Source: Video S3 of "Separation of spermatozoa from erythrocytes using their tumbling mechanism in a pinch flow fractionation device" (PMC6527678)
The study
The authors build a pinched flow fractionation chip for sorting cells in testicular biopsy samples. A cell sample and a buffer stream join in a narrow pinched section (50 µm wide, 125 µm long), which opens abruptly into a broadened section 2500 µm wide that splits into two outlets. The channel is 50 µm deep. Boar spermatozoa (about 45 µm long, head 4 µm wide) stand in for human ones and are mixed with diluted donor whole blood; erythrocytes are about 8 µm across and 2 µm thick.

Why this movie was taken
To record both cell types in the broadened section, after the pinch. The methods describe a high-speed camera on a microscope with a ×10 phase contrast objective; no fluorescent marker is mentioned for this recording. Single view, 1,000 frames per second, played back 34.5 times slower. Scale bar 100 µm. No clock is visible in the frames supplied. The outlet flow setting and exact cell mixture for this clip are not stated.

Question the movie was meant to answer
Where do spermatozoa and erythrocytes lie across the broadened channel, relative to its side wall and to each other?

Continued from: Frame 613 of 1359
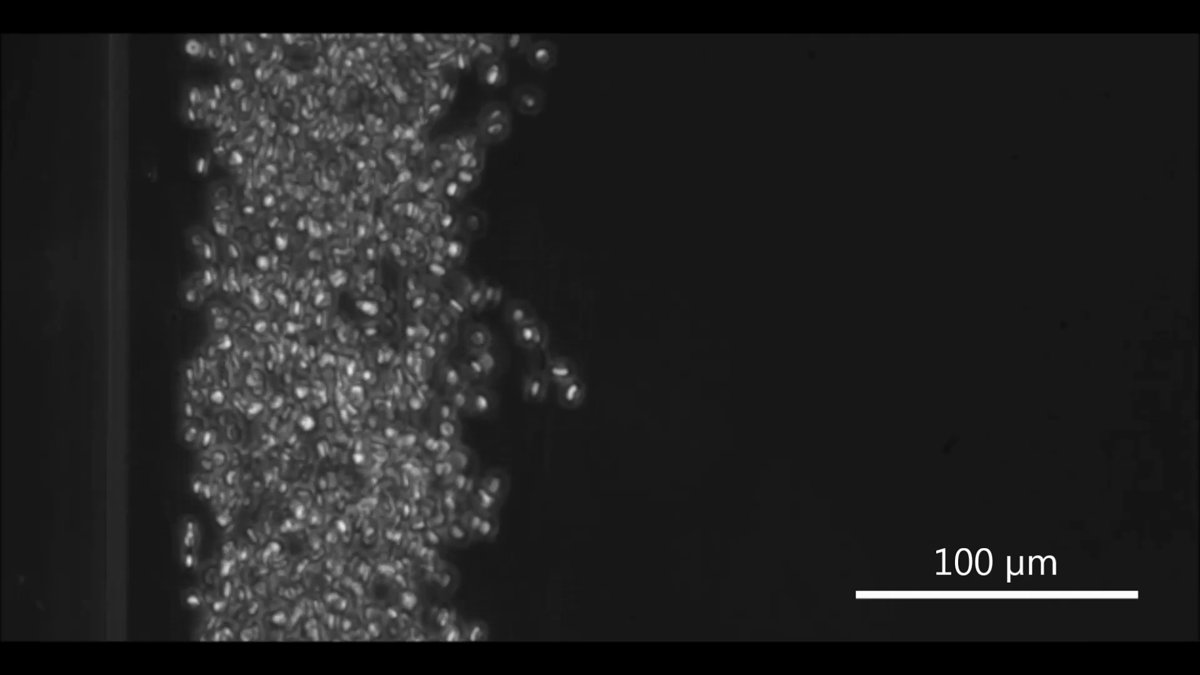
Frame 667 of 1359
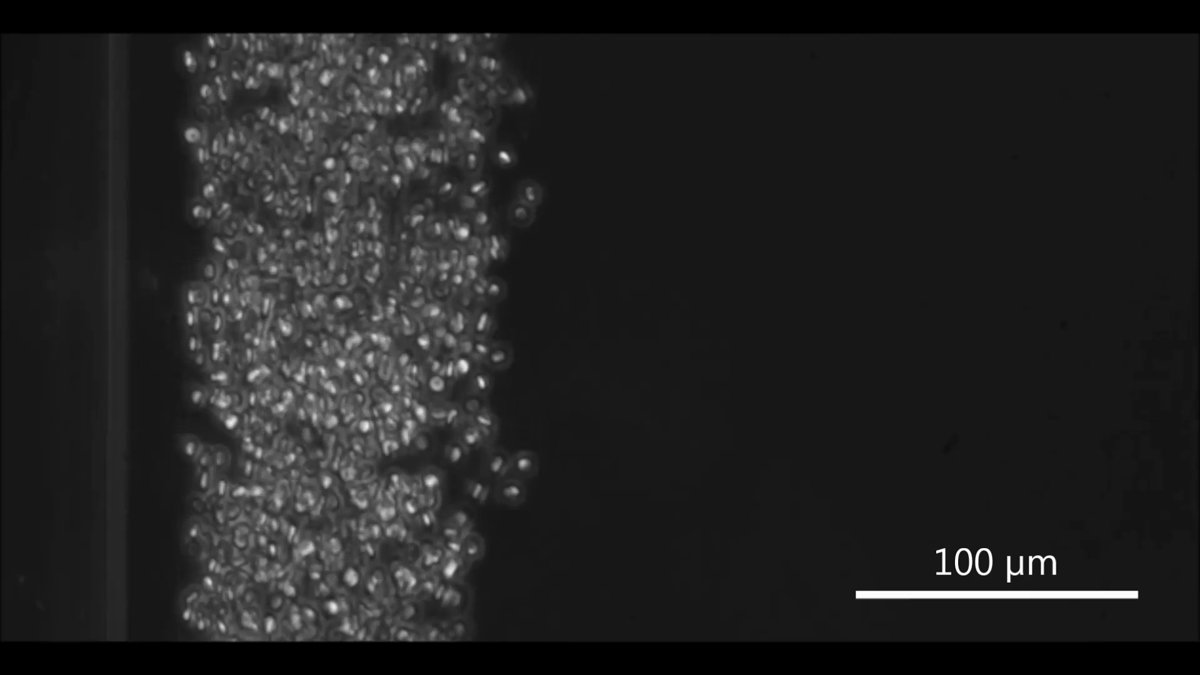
The oblique train at the far tail now behaves as separate erythrocytes, which weakens the hidden-flagellum alternative. Its trailing cells kept gaining on the leader, cutting their lag from about 21 to 13 µm by frame 649, just before it left. A single spermatozoon would not steadily shorten this way, whereas cells at different depths would. The leader drifted about 4% wallward to the end.

A looser group of about four erythrocytes has followed it. Its outermost cell travelled about 145 µm and settled from roughly 147 to 140 µm from the wall. The group borders a cell-poor notch in the dense stream that travels along with it, so uneven delivery through the pinch probably shaped both. Erythrocytes still stay out of the strip by the wall, where the small, faint body keeps creeping downstream in the same lane.

Inside the stream, about 50 µm from the wall, lies a thin, flow-aligned outline some 15 µm long. It could be part of a flagellum, since long thin bodies tend to align with flow, but no head is visible and abutting erythrocyte edges could mimic it.

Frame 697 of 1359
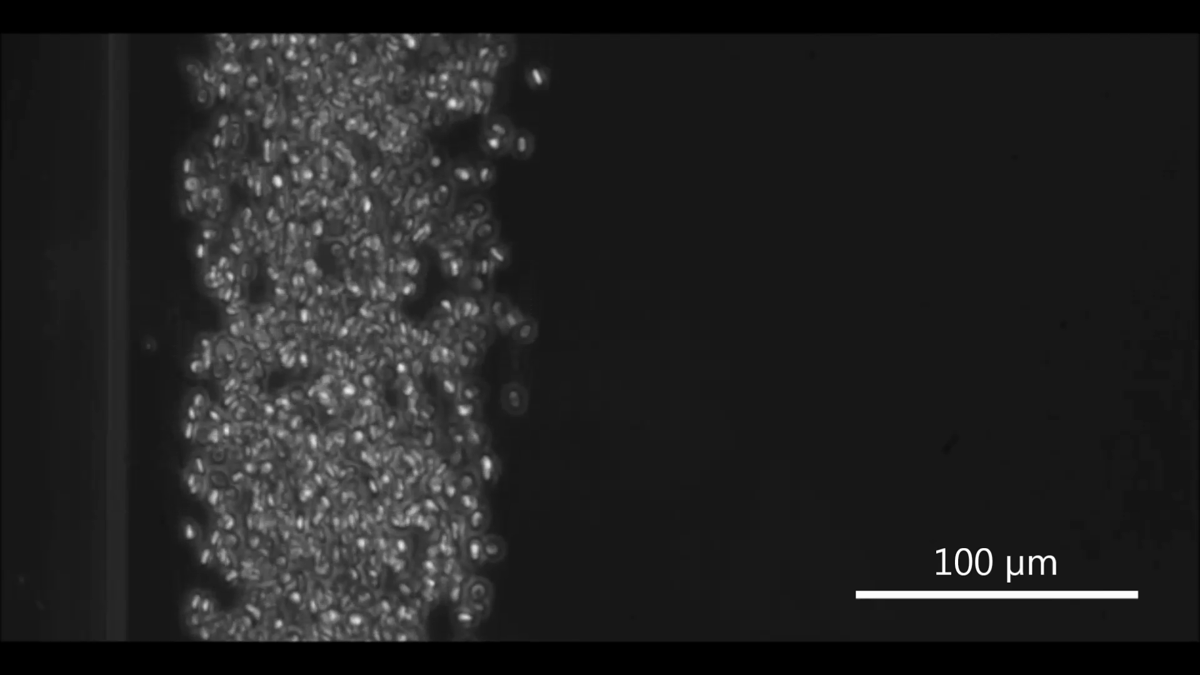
The pinch is delivering something besides the main erythrocyte stream. The small, faint body about 8 µm from the side wall advances another 23 µm or so, with almost no sideways shift. It has now kept one lane since about frame 556, which argues against a passing image fluctuation. Donor whole blood contains platelets, only 2–3 µm across, which pinched sorting should place closest to the wall. A platelet or cell fragment is therefore plausible, although an out-of-focus erythrocyte is possible.

At the opposite fringe, a pair of erythrocytes stretches apart from about 7 to 25 µm. The leader, a haloed ring slightly nearer the wall, covers about 66 µm against 48 µm for its partner; both drift 4–5% wallward. This again fits different depths, with the defocused ring probably in faster fluid.

The looser group of four is leaving, and new stragglers and gaps have arrived, consistent with uneven feeding. I could not follow the possible flagellum outline as one continuous body, so that suggestion gains no support.

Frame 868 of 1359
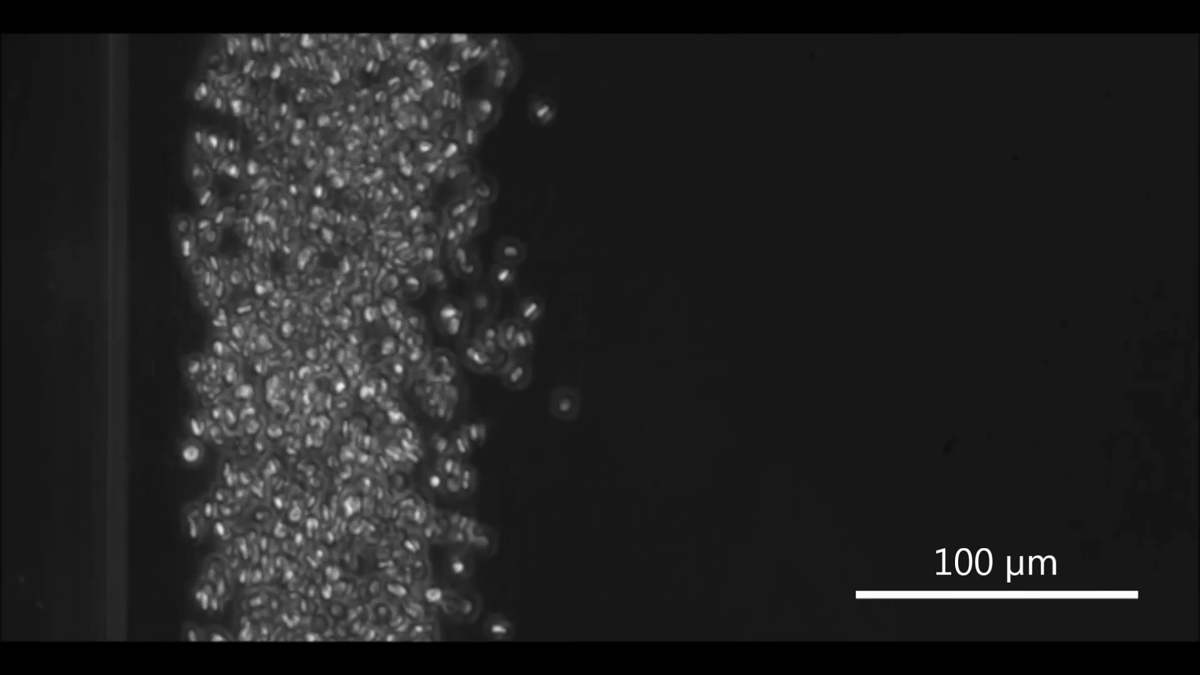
The pinch is now also delivering faint cells that differ from erythrocytes, so possible spermatozoa come into view. From about frame 748, a dim body crosses open buffer some 183–193 µm from the wall, beyond every erythrocyte, and leaves near frame 805. It brightens briefly around frames 775–781 into two lobes, perhaps as it turns or passes focus. A second, dimmer one, a pair of parallel flow-aligned bars about 6 µm apart and 10 µm long, passes from 151 to 147 µm, inside the stragglers' lanes. Both move steadily at 2.2–2.7 µm per frame, so they are carried bodies. In a companion recording from this study, the marked spermatozoon is also nearly invisible beside bright erythrocytes. Defocused spermatozoa are therefore my leading guess, but neither a head nor a flagellum is resolved.

The erythrocytes keep to one steady band. A loose group arrives near frame 839, behind a haloed ring that entered near 161 µm around frame 818, while the dense stream's edge beside it recedes to roughly 105 µm, again suggesting uneven feeding.

The faint body beside the wall left near frame 845, having moved at about 40% of a slow fringe erythrocyte's speed, close to what side-wall drag alone predicts. A fainter one follows in nearly the same lane, which favours platelets or fragments. A rounded, grainy mass about 15 µm wide lies at the stream's buffer-side edge, probably overlapping erythrocytes, though a leukocyte is possible.

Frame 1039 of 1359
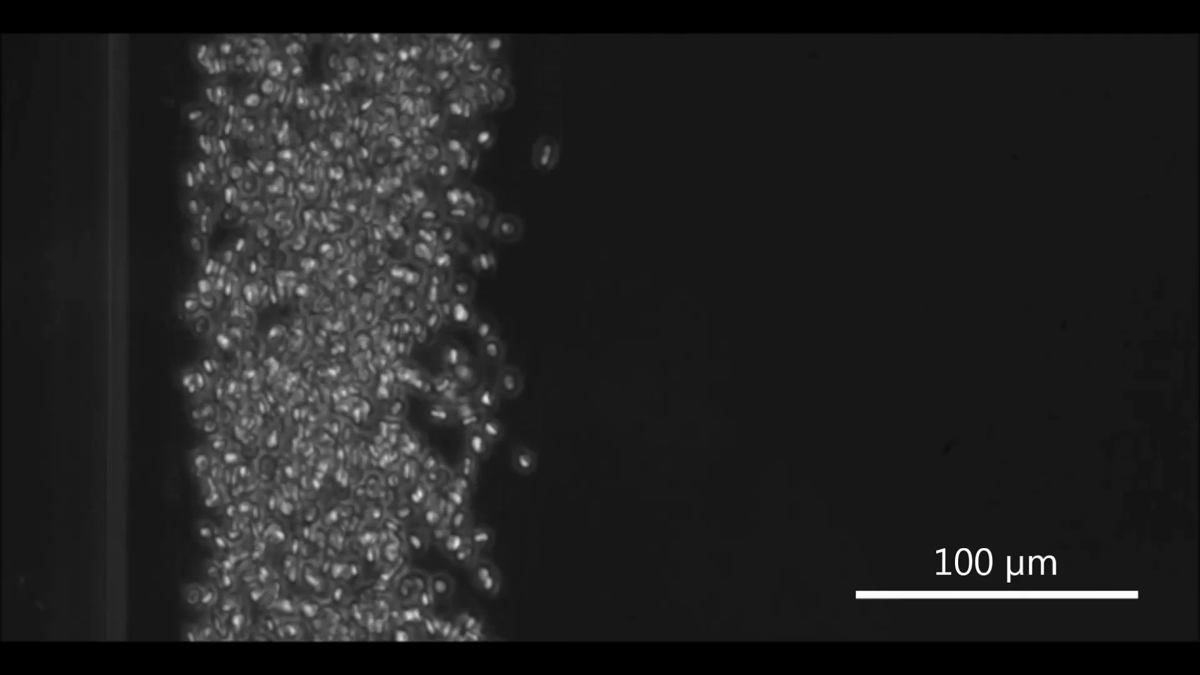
The pinch has delivered another faint body well outside the erythrocytes, strengthening the case for spermatozoa. It passes through open buffer from about 206 µm from the side wall near frame 898 to 198 µm near frame 952. It advances about 82 µm per 28 frames, slightly faster than the quickest fringe erythrocytes, and leans about 5% wallward. Its clearest images show two parallel, flow-aligned bars, about 7 µm apart and 10–15 µm long, much like the dim bodies before it; any longer trail is a compression trace. A defocused spermatozoon is my leading guess: a long cell that cannot lie flat against the pinch wall would keep its centre farther out. No head or flagellum is resolved, so other faint cells or debris remain possible.

The erythrocytes keep their wall gap and main band. An outer straggler travelled about 125 µm and drifted about 5 µm wallward, from 147 to 142 µm, while cell-poor pockets again passed along the buffer-side edge. The grainy mass loosened into separate erythrocyte-like bodies between frames 868 and 886, which favours overlapping erythrocytes over a leukocyte. The second faint body beside the wall left near frame 985, still about 7 µm from it.

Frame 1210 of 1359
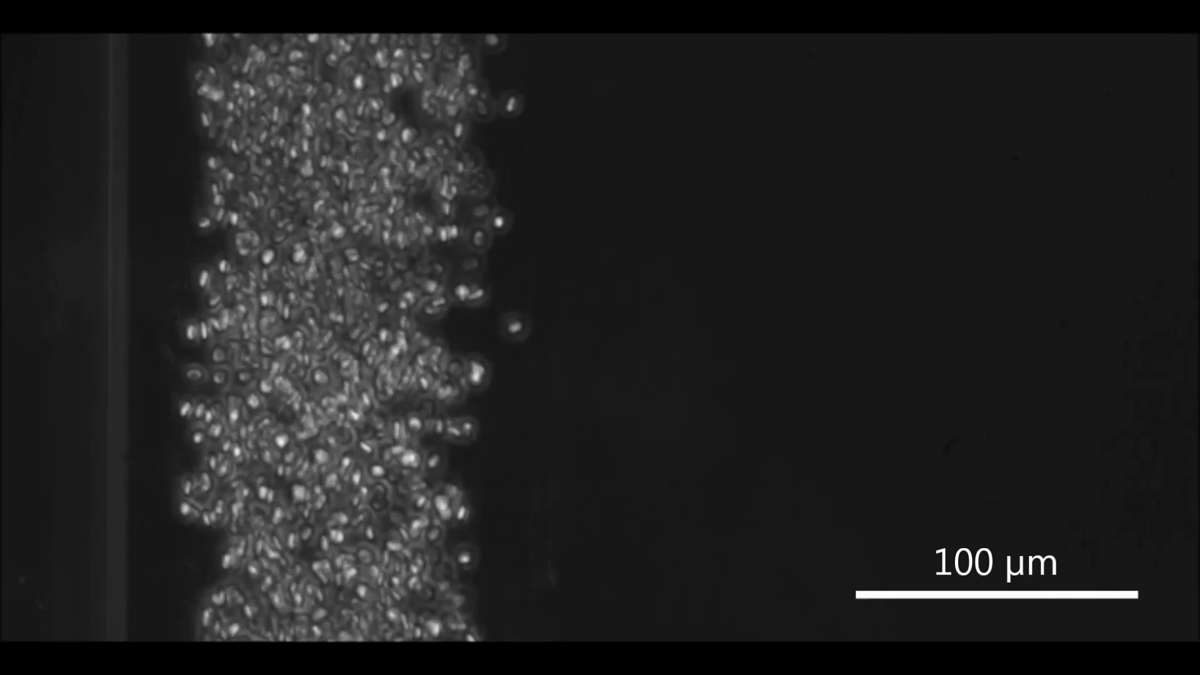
The pinch has released the best spermatozoon candidate so far: a compact, bright body with a faint trailing structure, well beyond the erythrocyte fringe. It passes from about 195 to 185 µm from the side wall between frames 1093 and 1165 while advancing some 205 µm, faster than the fringe erythrocytes at 145–150 µm, so it probably rides near mid-depth. The faint structure extends about 30 µm upstream and ends in two parallel bars. Those bars stay some 20 µm behind the body as it travels, and isolated erythrocytes carry nothing comparable even in the clearest images. A head towing a defocused flagellum would look like this, giving a length of roughly 35 µm for a 45 µm cell seen incompletely. An erythrocyte followed at fixed distance by a fainter cell is less likely but possible.

From about frame 1141, another dim, double-barred body travels from roughly 154 to 149 µm, behind an erythrocyte pair but on its own faster track. If it is also a spermatozoon, its lane overlaps that of erythrocyte stragglers.

That pair stays 12–14 µm apart while its rings become compact bright bars and then rings again, suggesting rotation. Erythrocytes otherwise keep their band, though cell-poor notches indent both edges, again suggesting uneven feeding.

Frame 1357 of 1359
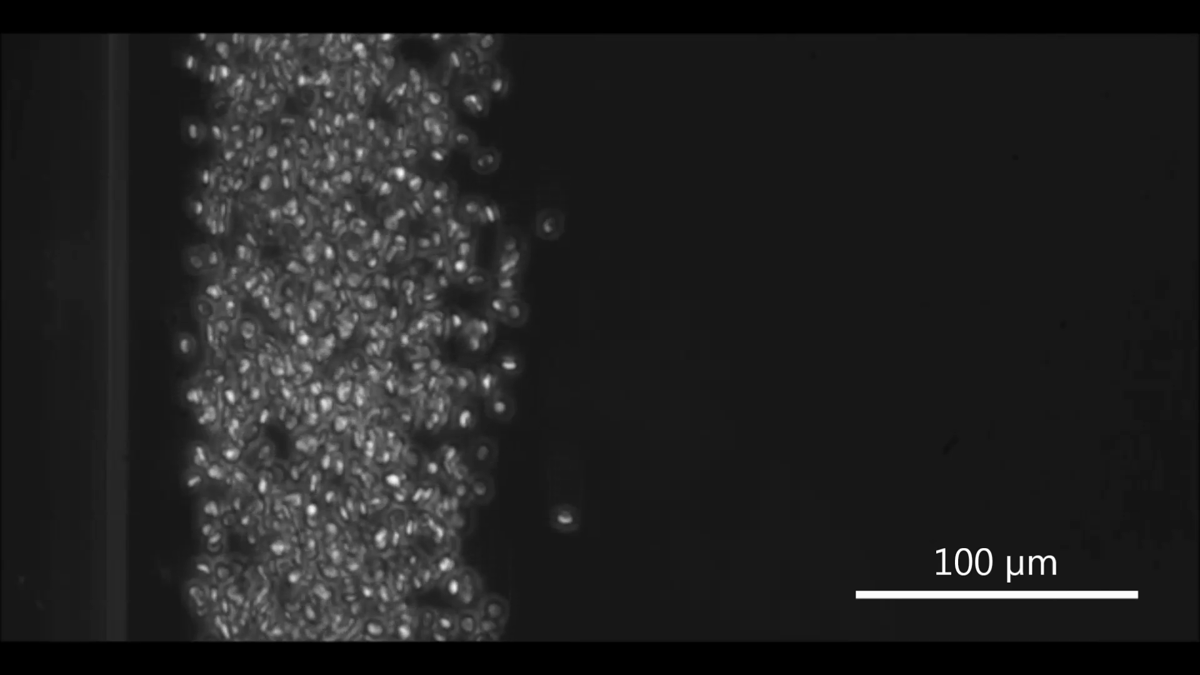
The pinch is still delivering erythrocytes to the same band as the clip ends, starting about 20 µm from the side wall and thinning out near 140 µm. An outlying cell advances about 123 µm between frames 1308 and 1357 while moving from roughly 160 to 156 µm from the wall, close to the familiar 4% lean.

This cell changes from a faint, haloed ring to a bright bar across the flow without slowing noticeably. It probably rotated, though refocusing is possible, and it outruns a haloed ring about 6 µm nearer the wall (roughly 63 against 54 µm). Ring shape is therefore an unreliable guide to depth, which weakens my idea that rings ride in faster fluid. This stray erythrocyte looks as compact as the earlier candidate near 190 µm but has no trailing structure, so it is the trail, not the bright spot, that suggests a spermatozoon there.

No new faint body appears in the buffer beyond the fringe. A faint speck about 11–13 µm from the side wall creeps along at only 0.5 µm per frame, and may be another platelet or fragment. Cell-poor pockets still suggest uneven feeding. The erythrocyte lane is clear; the likely spermatozoa lie mostly outside it, but none shows a sharply resolved head and flagellum.

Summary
Pinched flow fractionation turns small differences in cell position at the pinch into large separations. Buffer presses cells against one pinch wall, and the expansion then spreads the streamlines their centres occupy. Throughout the clip (frames 1–1357), the pinch delivered erythrocytes to a steady, crowded band from about 20–25 to 125–140 µm from the side wall, although the passengers had largely changed by frame 205. Stragglers came in bursts near 145–165 µm (frames 1, 613, 839, 1357), and cell-poor pockets passed along the edges, probably from uneven feeding. Erythrocytes overtook neighbours without changing lanes (frames 52–109), so they probably travel at different depths. Outer cells leaned about 4–5% wallward while those nearest the wall ran parallel to it, consistent with passive transport after sorting at the pinch. At one millisecond per frame, as the stated playback implies, the clip lasts about 1.36 s and fringe erythrocytes travel at roughly 1.3–2.8 mm/s. Five faint or trailing bodies, probably spermatozoa, passed mainly outside the erythrocytes from frame 742 onward.

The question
The movie answers this clearly for erythrocytes and probably for spermatozoa. The main erythrocyte band lies about 20–25 to 125–140 µm from the side wall, with sparse cells from roughly 12 to 165 µm. Three spermatozoon candidates passed farther out: a dim body at 183–193 µm (frames 748–805), another at 206–198 µm (frames 898–952), and a compact body with a structure trailing about 30 µm behind it at 195–185 µm (frames 1093–1165). The last is the strongest, because isolated erythrocytes carry no such trail. Two similar dim bodies travelled at 151–147 µm (frames 742–818) and 154–148 µm (frames 1141–1213), among the erythrocyte stragglers. If these are spermatozoa, they lie mostly 20–40 µm beyond the outermost erythrocytes, with a slight overlap at the fringe. In a companion recording of the pinch, a marked spermatozoon is equally faint and runs outside the erythrocyte stream. No candidate here shows a sharply resolved head joined to a flagellum, and spermatozoa hidden within the dense band cannot be excluded, so identity and the full extent of overlap remain probable rather than proven.

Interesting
1. Some erythrocytes appear to rotate after the pinch, switching between ring and bar (frames 97–109, 490–550, 1308–1357). One went from bar to ring and back at constant speed, which fits rotation better than a change of depth. If orientation also varies inside the pinch, one disc-shaped cell type could occupy many lanes, broadening the band. Rotation is likely; its role in broadening is a guess. Filming single cells through the pinch, then comparing native with sphered erythrocytes, would test both.

2. A small, faint body travelled about 8 µm from the wall (frames 556–845), inside the erythrocytes' clear strip, and a fainter one followed at about 7 µm (frames 724–985). They could be platelets, sorted wallward by their small size. Confidence is low to moderate. Label platelets with anti-CD41, or repeat with platelet-depleted blood.

3. Erythrocytes reached the far tail in groups, often beside cell-poor pockets (frames 613–667, 839–868). Collisions in the pinch may push cells outward together, which could contaminate a sperm outlet. The grouping is clear, but collisions are only one explanation, alongside uneven feeding. Serial blood dilution with simultaneous pinch imaging would help separate them.

